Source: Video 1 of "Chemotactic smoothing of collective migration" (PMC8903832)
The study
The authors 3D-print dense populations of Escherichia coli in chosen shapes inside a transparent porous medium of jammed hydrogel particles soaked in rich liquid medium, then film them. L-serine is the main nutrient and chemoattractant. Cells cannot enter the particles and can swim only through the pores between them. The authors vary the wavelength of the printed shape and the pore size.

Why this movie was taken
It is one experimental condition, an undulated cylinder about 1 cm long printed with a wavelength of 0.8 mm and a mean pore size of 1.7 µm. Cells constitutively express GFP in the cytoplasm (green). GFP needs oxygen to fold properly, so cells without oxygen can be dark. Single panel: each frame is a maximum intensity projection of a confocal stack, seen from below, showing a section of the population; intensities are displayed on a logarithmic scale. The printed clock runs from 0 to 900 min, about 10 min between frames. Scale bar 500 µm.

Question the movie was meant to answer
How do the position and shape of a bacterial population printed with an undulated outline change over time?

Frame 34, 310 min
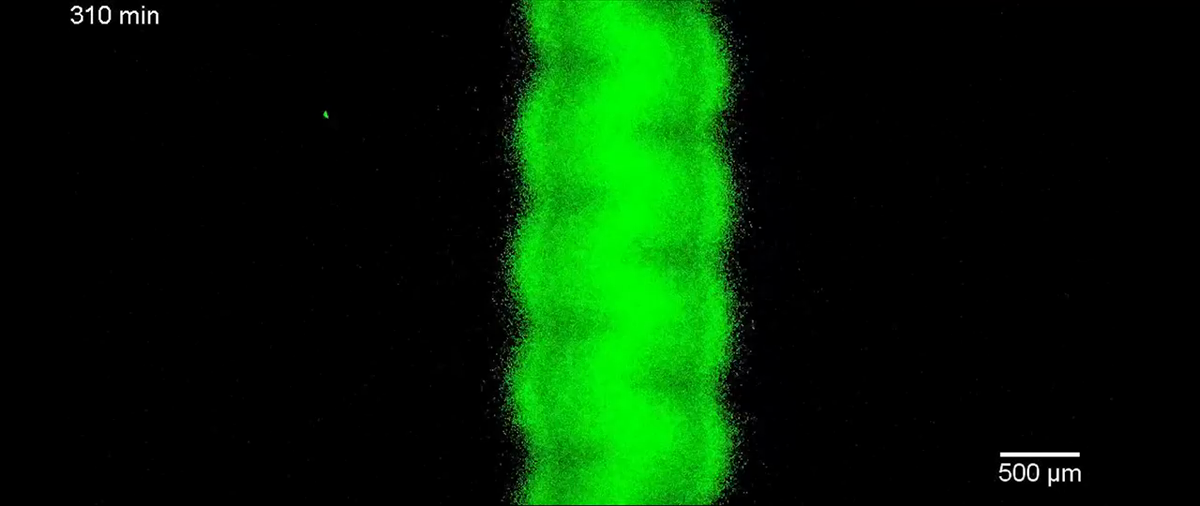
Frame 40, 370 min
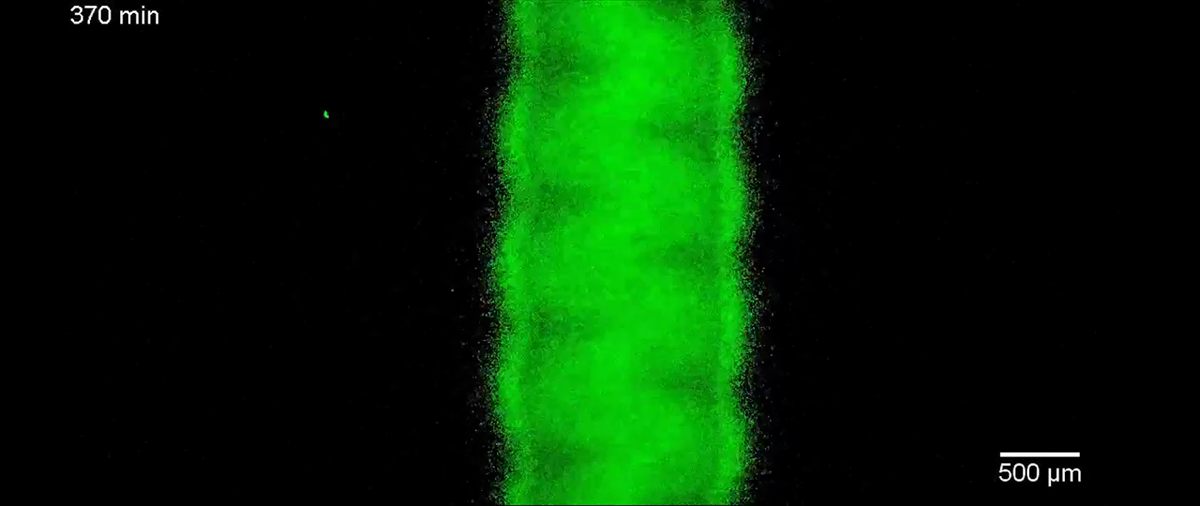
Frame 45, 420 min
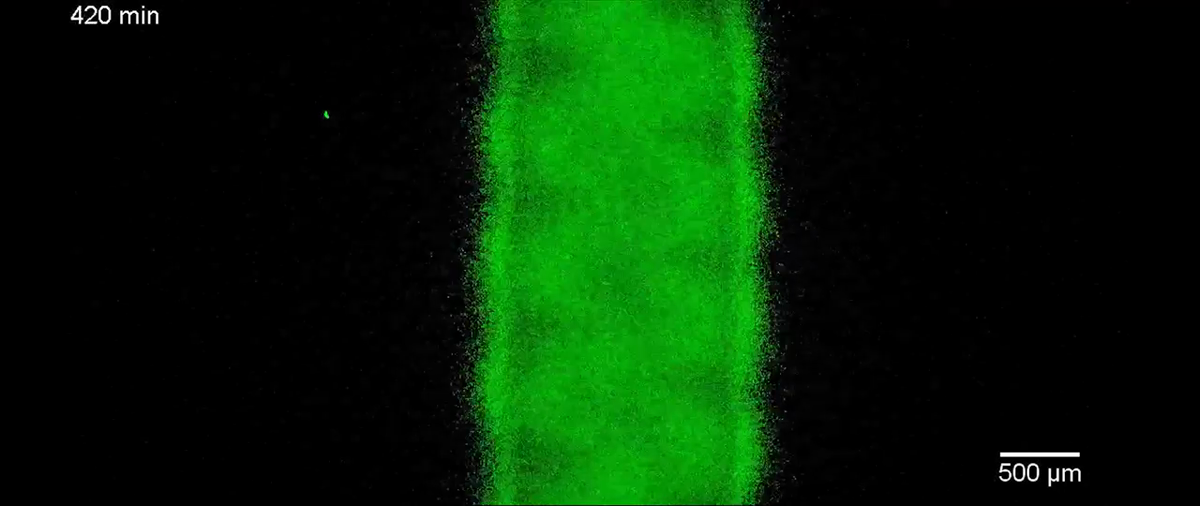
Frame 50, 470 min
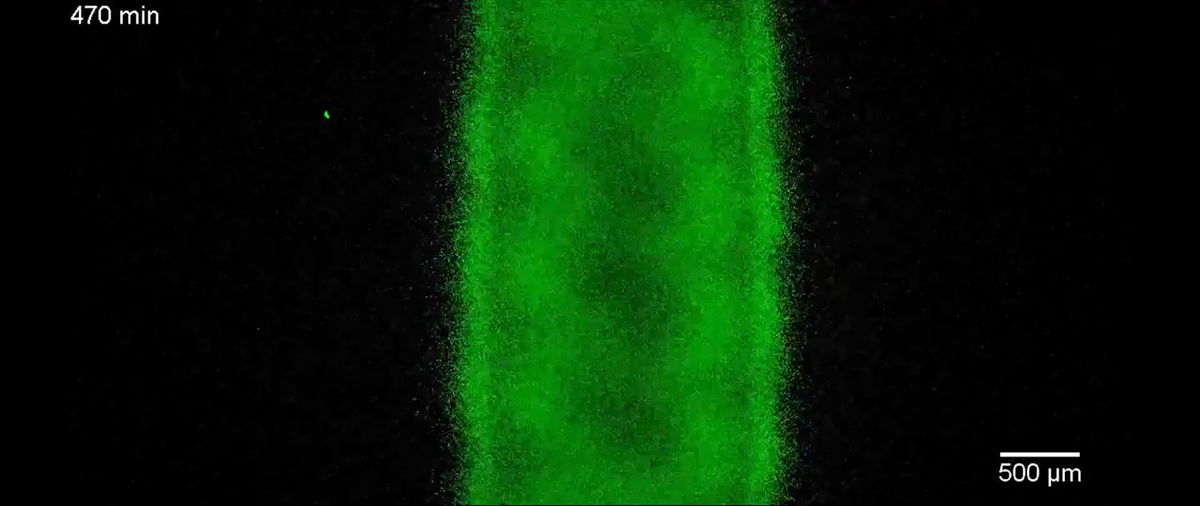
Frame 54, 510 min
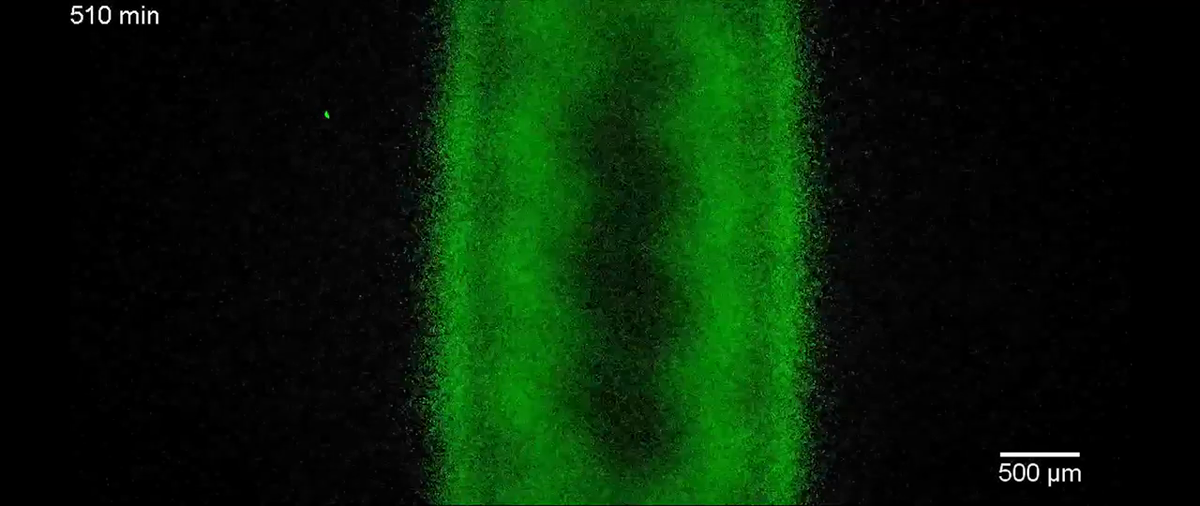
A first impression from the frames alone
Fronts slow, then accelerate about threefold after the undulation is nearly gone. Seen: edges surge to almost 3 µm/min near 200 min, run near 2 µm/min at 300-400 min, then reach about 4.5-5 µm/min by 560-670 min and 6-7 µm/min at the end, while the leading bands dim. Smoothing alone cannot explain continued acceleration along nearly straight fronts. Inference: candidates are enrichment of faster or less easily trapped cells, physiological acclimation with more motility, a switch to a second attractant, relaxing radial curvature, or fronts reaching the sample wall or surface. A rising display gain could exaggerate the edge, but not the movement of the band crest.

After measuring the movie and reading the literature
Bacterial fronts slow, then speed up threefold
In both of the tight-gel experiments opened, bacteria spreading from a printed wavy line briefly sped up, slowed near 270-320 minutes, and then moved about three times faster over the next several hours, even where the line was still clearly wavy; the cause is untested.

What cannot be tested comes first: no movie shows depth, chemistry or single cells, and the straight-cylinder paper using this setup could not be opened. The cause is therefore open, and I cannot claim the acceleration is unpublished.

The acceleration itself is real. In Video 1 the left crest moves at 2.1 µm/min at 310-370 min and 6.25 at 730-790; the right goes from 1.95 to 5.8. Three of three strips agree on each side. A stationary speck stays in place, and display gain cannot move a crest. Earlier, the edge shows a surge to about 2.4 µm/min near 200 min and a modest dip to about 1.8 near 320.

Flattening of the wave is not the main cause. Video 2, with the same pores and a four-fold longer wave, also surges near 180 min, dips near 270 and triples to about 4 µm/min by 570-600, while plainly wavy. That makes 2 of 2 experiments at this pore size. Video 2 then levels off, so the further rise to 6 belongs to Video 1 alone, and its dip rests on a fixed brightness level. Smoothing does make its concave sides locally faster. Looser pores (Video 3) give only a start-up acceleration in a 29-minute record.

Part of this is known. The authors report that packed cells block each other before a front forms, and their model slows crowded cells. Their simulations at this pore size accelerate smoothly from about 1.5 to 2.4-2.6 µm/min; a companion paper describes crowding relief followed by a constant 2.5 µm/min. The crest dims and the edge broadens as it speeds up, as relief of crowding would predict. But the experiments exceed the model by about 1.6- to 2.5-fold and show a surge and dip it lacks. That excess is what remains.

Walls are the strongest rival. The print lies 500-1000 µm from the nearest boundary, close to the half-width at which the rise starts. The two experiments line up better in time for the dip, but better in distance when they reach 4 µm/min, so timing does not settle it. Enrichment of less easily trapped cells, acclimation or a changed attractant would also fit.

The source paper's Fig 1 plots undulation amplitude, not front speed, and its text sets early transients aside. A yz view of the raw stacks, prints at different depths, and cells re-printed from the late front would separate the explanations.

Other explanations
1. Sample wall reached (about 25%). For: printed about 500-1000 µm from any boundary; the rise begins at half-widths of about 600-900 µm; 4 µm/min is reached at nearly the same half-width in Videos 1 and 2 (about 1200 and 1170 µm), and haze ahead of the front grows from about 430 min in Video 1. Against: a single crest carries a smooth rise; the start of the rise differs more in half-width (minima about 700 vs 450 µm) than in time (320 vs 270 min). A maximum projection hides z, so not excluded.
2. Enrichment or acclimation to less easily trapped cells (about 15%). For: broad fast edge, and a constant-trait model falls short. Against: no single-cell or re-printing data.
3. Change of attractant, metabolism or oxygen (about 10%). For: surge and dip unexplained by the model, rich medium. Against: acceleration starts before the core darkens at about 470 min; no second band overtakes; no chemistry.
4. Undulation smoothing as the main cause: rejected by Video 2, but it does modulate local speed there (concave sides 4.5-4.8, convex sides about 3.1-3.6 µm/min at 540-615 min).
5. Radial curvature: untested here; expected to relax smoothly, so unlikely to give a surge and dip.
6. Display gain, drift, repeated frames: cannot move a crest; rejected for the main effect.

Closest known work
PMC9119553 (Amchin 2022; opened, passages read), nearest: same group and model; slow crowded start, pulse detaches, then approaches a constant 0.15 mm/h (2.5 µm/min) at intermediate confinement. What is left as new: the dip, and the continued rise to 4-6 µm/min.
PMC12873837 (phage and chemotaxis preprint; opened): front forms after about 2 h, then constant about 17 µm/min in packed-gel capillaries.
PMC8391059 (Bhattacharjee 2021, straight cylinders, same setup): could not be opened; the likeliest place for a front-position plot, so novelty is limited.
PMC5988668 (Fu 2018) and PMC5441876: openings of abstracts only; phenotype sorting in bands, and evolved faster migration.

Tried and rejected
Rejected: drift (dot fixed), repeated frames (only 0 and 10 min duplicated), threshold bias in Video 1 (crest gives the rise too), local artefact in y, smoothing as the main cause.
Measurements against my reading: (a) Video 2 levels off at 3.7-4.0 µm/min after 570 min, so the continued rise above 5 is 1 of 2 experiments. (b) Time and distance alignment is mixed: the dip aligns better in time, the 4 µm/min crossing better in half-width. (c) In Video 2 no leading crest exists before about 495 min, so its dip and early rise rest on one fixed display level. (d) The model undershoots and lacks the dip. (e) The dot is near saturation. (f) The right crest slows to 3.79 at 610-670 min, in compression-smeared frames, not interpreted. (g) Right-crest values after 790 min and fixed-level edges after about 690 min were discarded.

